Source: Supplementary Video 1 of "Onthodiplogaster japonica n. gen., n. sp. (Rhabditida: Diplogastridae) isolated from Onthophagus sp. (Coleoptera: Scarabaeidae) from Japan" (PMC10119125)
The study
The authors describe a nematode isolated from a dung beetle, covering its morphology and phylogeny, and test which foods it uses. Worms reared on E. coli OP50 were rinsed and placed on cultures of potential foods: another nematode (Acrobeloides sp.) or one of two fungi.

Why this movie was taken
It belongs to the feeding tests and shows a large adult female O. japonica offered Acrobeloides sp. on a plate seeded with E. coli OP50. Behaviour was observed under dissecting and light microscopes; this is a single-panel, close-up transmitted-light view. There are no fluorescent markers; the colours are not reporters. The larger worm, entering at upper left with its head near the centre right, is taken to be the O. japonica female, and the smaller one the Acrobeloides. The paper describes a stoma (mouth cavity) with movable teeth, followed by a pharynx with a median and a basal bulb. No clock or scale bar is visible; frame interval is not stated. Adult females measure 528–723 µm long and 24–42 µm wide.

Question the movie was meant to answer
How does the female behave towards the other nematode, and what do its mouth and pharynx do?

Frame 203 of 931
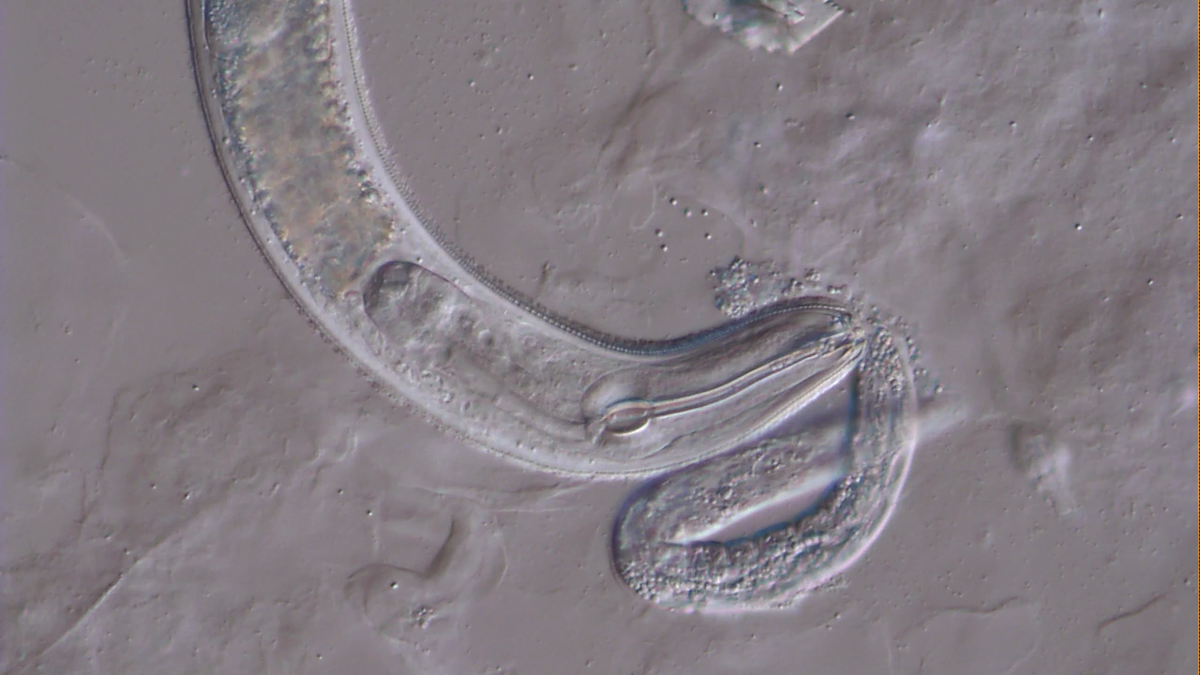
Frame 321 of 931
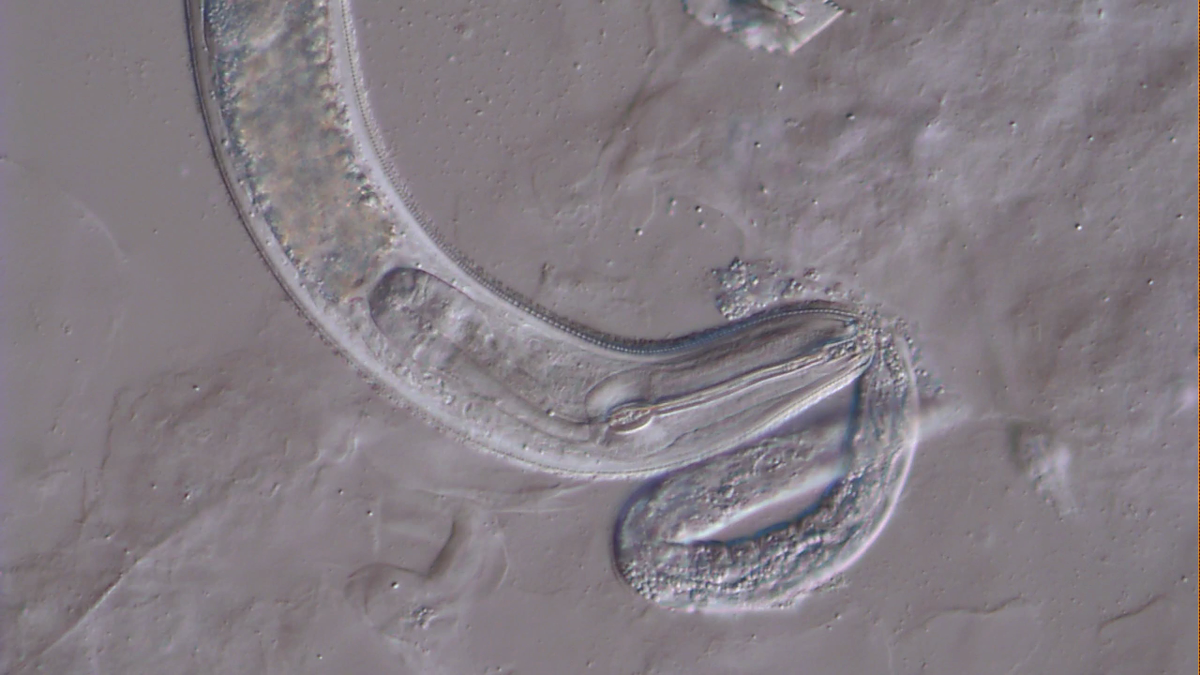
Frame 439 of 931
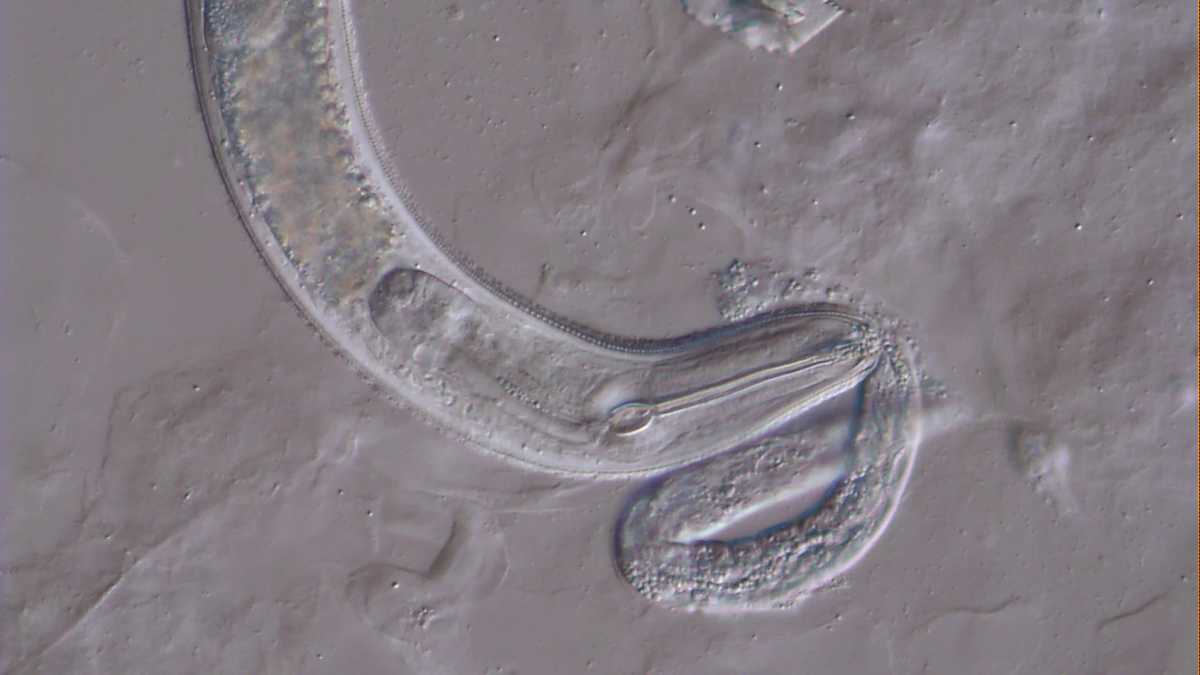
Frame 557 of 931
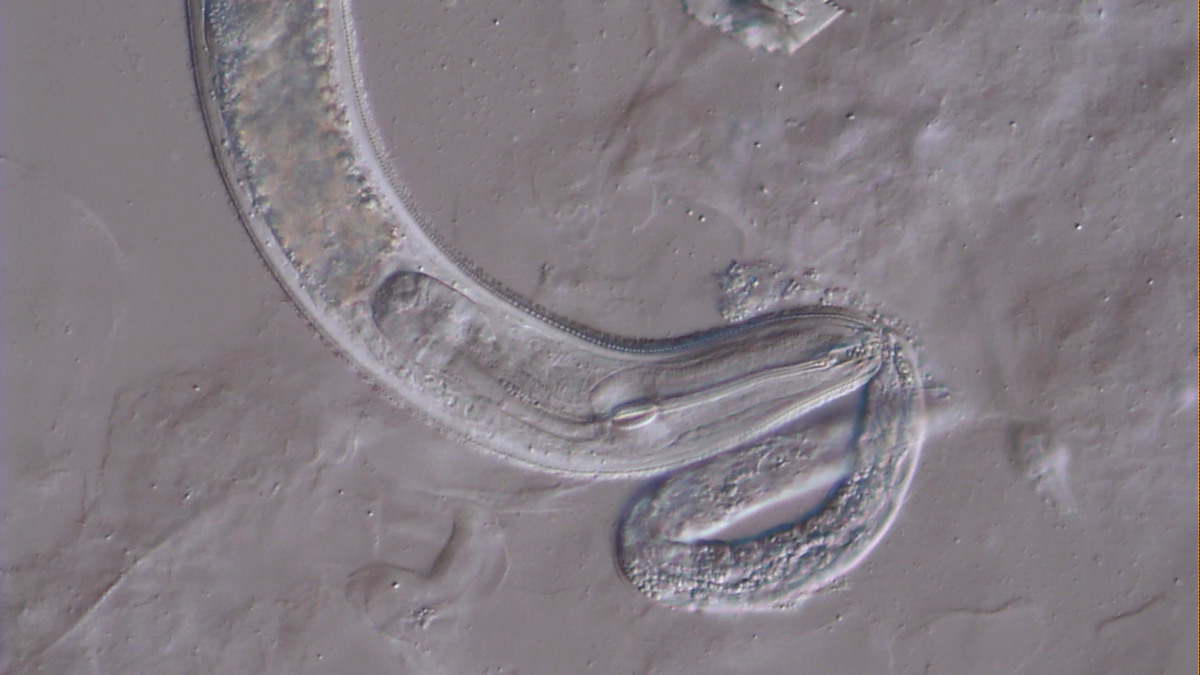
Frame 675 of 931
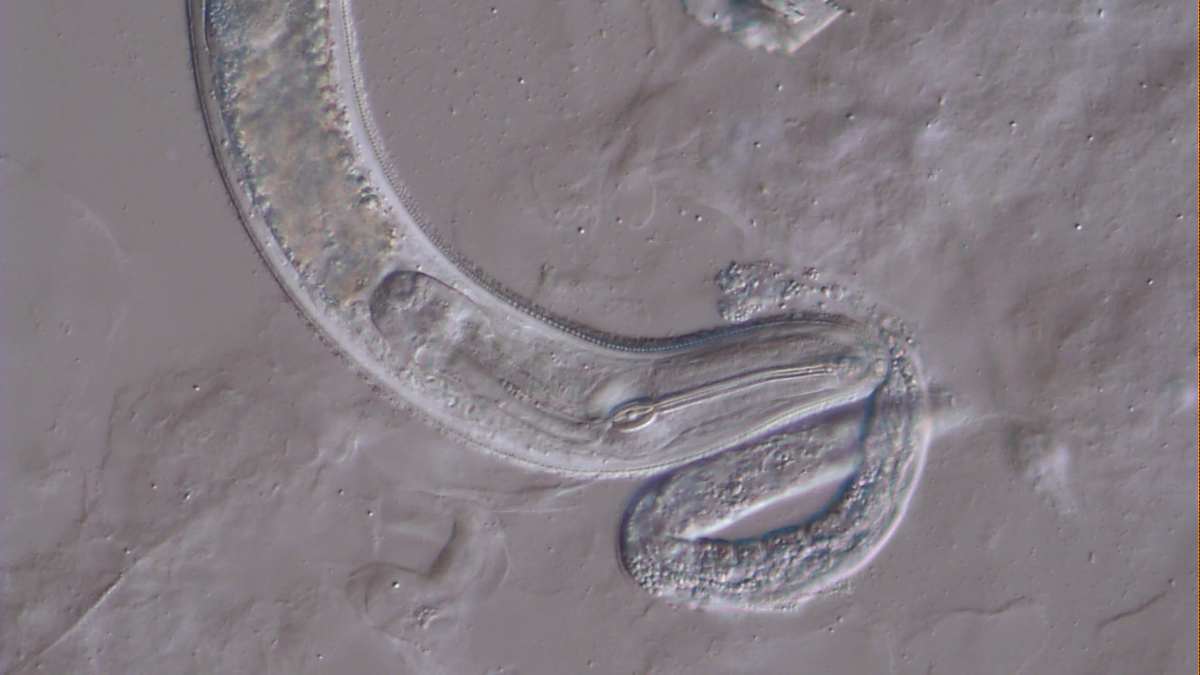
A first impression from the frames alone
Food waits in the isthmus and advances only with a later loaded closure. Seen: a load leaves the median bulb as it closes near 353–361 and stops in the isthmus as a beaded row. It sits through the next opening, then jumps backward when further granules join at the closure near 401–409. Weaker closures near 469 and 529 leave the row almost unmoved. By contrast, the train from frame 305 reached the basal bulb within about eight frames. Known: in C. elegans, isthmus peristalsis follows some pumps and carries a bolus to the terminal bulb. Inference: transport in this grinderless predator may need a threshold load, or may be pushed by the arriving plug rather than by a reliable peristaltic wave, making the isthmus a temporary store.

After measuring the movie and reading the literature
Swallowed food stalls halfway down a worm's throat
In one film of a predatory worm eating another worm, two of the four mouthfuls that could be followed crossed to the rear of the throat and two stopped halfway, where the food stayed through five more pump strokes; the cause is not known, but a need for a larger mouthful is not supported.

First, what could not be tested. No other movie resolves food in the isthmus (0 of 3). Muscle activity, lumen opening and load were not measured or controlled independently. Everything below comes from one female, and the cause remains open.

The nematode pharynx works in series: the front part (procorpus and median bulb) draws food in, and the rear part (isthmus, basal bulb, cardia) passes it to the gut. Prey granules are visible in this movie, so both steps can be followed.

The first reader's observation is right. Among 13 bulb closures, granule batches could be followed after four. Two of four (250, 305) reached the basal bulb. Two of four (355, 403) stopped in the isthmus. The row left by 355 sat through a bulb opening, then moved 45 px as more granules arrived at 401-409. At the next five of five closures it stayed within about 2 px of the surrounding tissue. It is clear to about frame 690.

The interpretation is only partly right. A temporary hold is seen. A fixed load threshold is not supported: in a matched window the stalled batch of 355 was similar to the passing batch of 305, with more contrast energy and slightly less area. That is one pair of batches and a crude measure.

A change in the rear pharynx is the better lead. Basal-bulb motion is larger after seven of seven early closures than after six of six later ones, with two control patches. Several results limit this. The basal bulb still moved at the first stall. Five of six late closures exceed the quiet maximum, so the response is reduced, not shown to be absent. Whether late closures exceed bulb-opening movement depends on the control patch. Clear posterior-isthmus motion followed only three of the first seven closures, and front-isthmus motion also fell in the last five. Uncoupling is my inference, at about 45%. A sticky plug and weaker late strokes remain live, and the single advance may be hydraulic push.

This belongs to a known kind. In Neodiplogaster the posterior pharynx sometimes did not open immediately after the anterior closed. In C. elegans food gathers in the anterior isthmus until a separate, infrequent peristalsis. The source text, Figs 2, 5 and 6 and the supplement do not report the stall. What is left as new is food seen held over five further closures in this animal.

A useful test would film isthmus lumen or calcium with beads of known number, across animals and feeding states.

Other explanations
1. Fixed load threshold, about 12%. For: the only advance coincided with visible new granules; late, poorly loaded strokes did nothing. Against: 1 stalled batch (355) was similar in size to the passing batch (305), with more energy but less area; bulb texture before the moving closure 403 (76) was no higher than before still closures 469, 529, 591. Early closures 27, 105 and 149 were followed by basal motion without evident granules, but the bulb was in another focal plane, so load there is unknown.
2. Weaker or emptier strokes late on, about 25% for the last five closures. For: less front-isthmus motion. Against: does not explain 355 or 403. Bulb-wall excursion (1.9-4.7 px in closures 27-403, 4.0-6.3 px later, some closed baselines drifting) shows no decline; closing speed does not sort passing 305 (1.3) from stalled 355 (1.4) and 403 (1.3).
3. Push by the arriving plug, about 45% for the single 45 px advance; compatible with the others. For: it tracks arrival of granules; isthmus described as narrow, not muscular. Against: at 405-407 the tail moves about 32 px and the front about 21. One event cannot decide.
4. Sticky granules or a plug, about 20%. For: compact, fixed row; it fits 355, where the basal bulb still worked. C. elegans hlh-6 mutants have a stuffed pharynx despite normal pumping (PMC2563036).
5. Satiety or the end of a bout as upstream cause: cannot tell.
6. Fixed structure or image artefact, under 2%: granules come from the bulb, jump and spread.
7. Mount pressure or neck bend, about 8%: not tested beyond the small tissue shifts.
Percentages are judgements and causes overlap.

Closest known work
Nearest: PMC4873264 (opened), Neodiplogaster acaloleptae. Same: anterior pharynx closes, posterior pharynx opens, then closes with the cardia open; the posterior part sometimes did not open immediately after the anterior closed. Differs: qualitative remark, no food followed. Left as new: food itself held in the isthmus over 5 further closures, in one O. japonica female.
PMC6499512 (opened), C. elegans. Same: pumps gather food in the anterior isthmus and a separate, infrequent peristalsis moves it on; holding in the front isthmus is therefore ordinary. Differs: fast pumping, a grinder.
PMC2563036 (opened), C. elegans hlh-6. Same: food held in the lumen with pumping intact; about one peristalsis per four pumps in normal worms. Differs: gland mutant.
PMC5677172 (opened by word search), Pristionchus predation: only an introductory mention of isthmus peristalsis.
PMC10119125 is the source.

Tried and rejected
Rejected or narrowed on re-checking: (1) a switch from answering every stroke to none: posterior-isthmus motion is clear after only 3 of 7 early closures, and 5 of 6 late closures exceed the quiet basal maximum. (2) Loss of basal response as cause of the first stall: basal motion persisted at 355. (3) Early closures as unloaded controls: bulb focus differs there. (4) Stroke size constant at 4-6 px: wrong; the range is 1.9-6.3 px.
Other measurements against the reading: the along-axis basal maximum for 403 falls at 399, before the closure; opening windows are a poor null, because several early ones overlap a closure or its after-motion, and they reach 4.08 and 3.38 with the two controls.
Load: the first comparison had unequal windows and was redone with matched windows. For 250 only a wide window fits: 99 and 590 px, against 105 and 628 px for 305; the wide value for 355 (162, 695 px) is contaminated by the older batch leaving the basal bulb. DIC contrast varies along the isthmus, so energy is a crude load measure. Automatic counts are noisy, with 2-8 peaks where no granules are evident.
Checks: drift by stationary tissue; focus shifts near 185, 635 and after 690, not between 355 and 403; basal contact sheets did not resolve lumen opening; S2 kymograph showed no food train, so it is no test. Searches 20-22, 24, 25, 32-34 found no report of such retention in a diplogastrid; older subscription papers were out of reach.

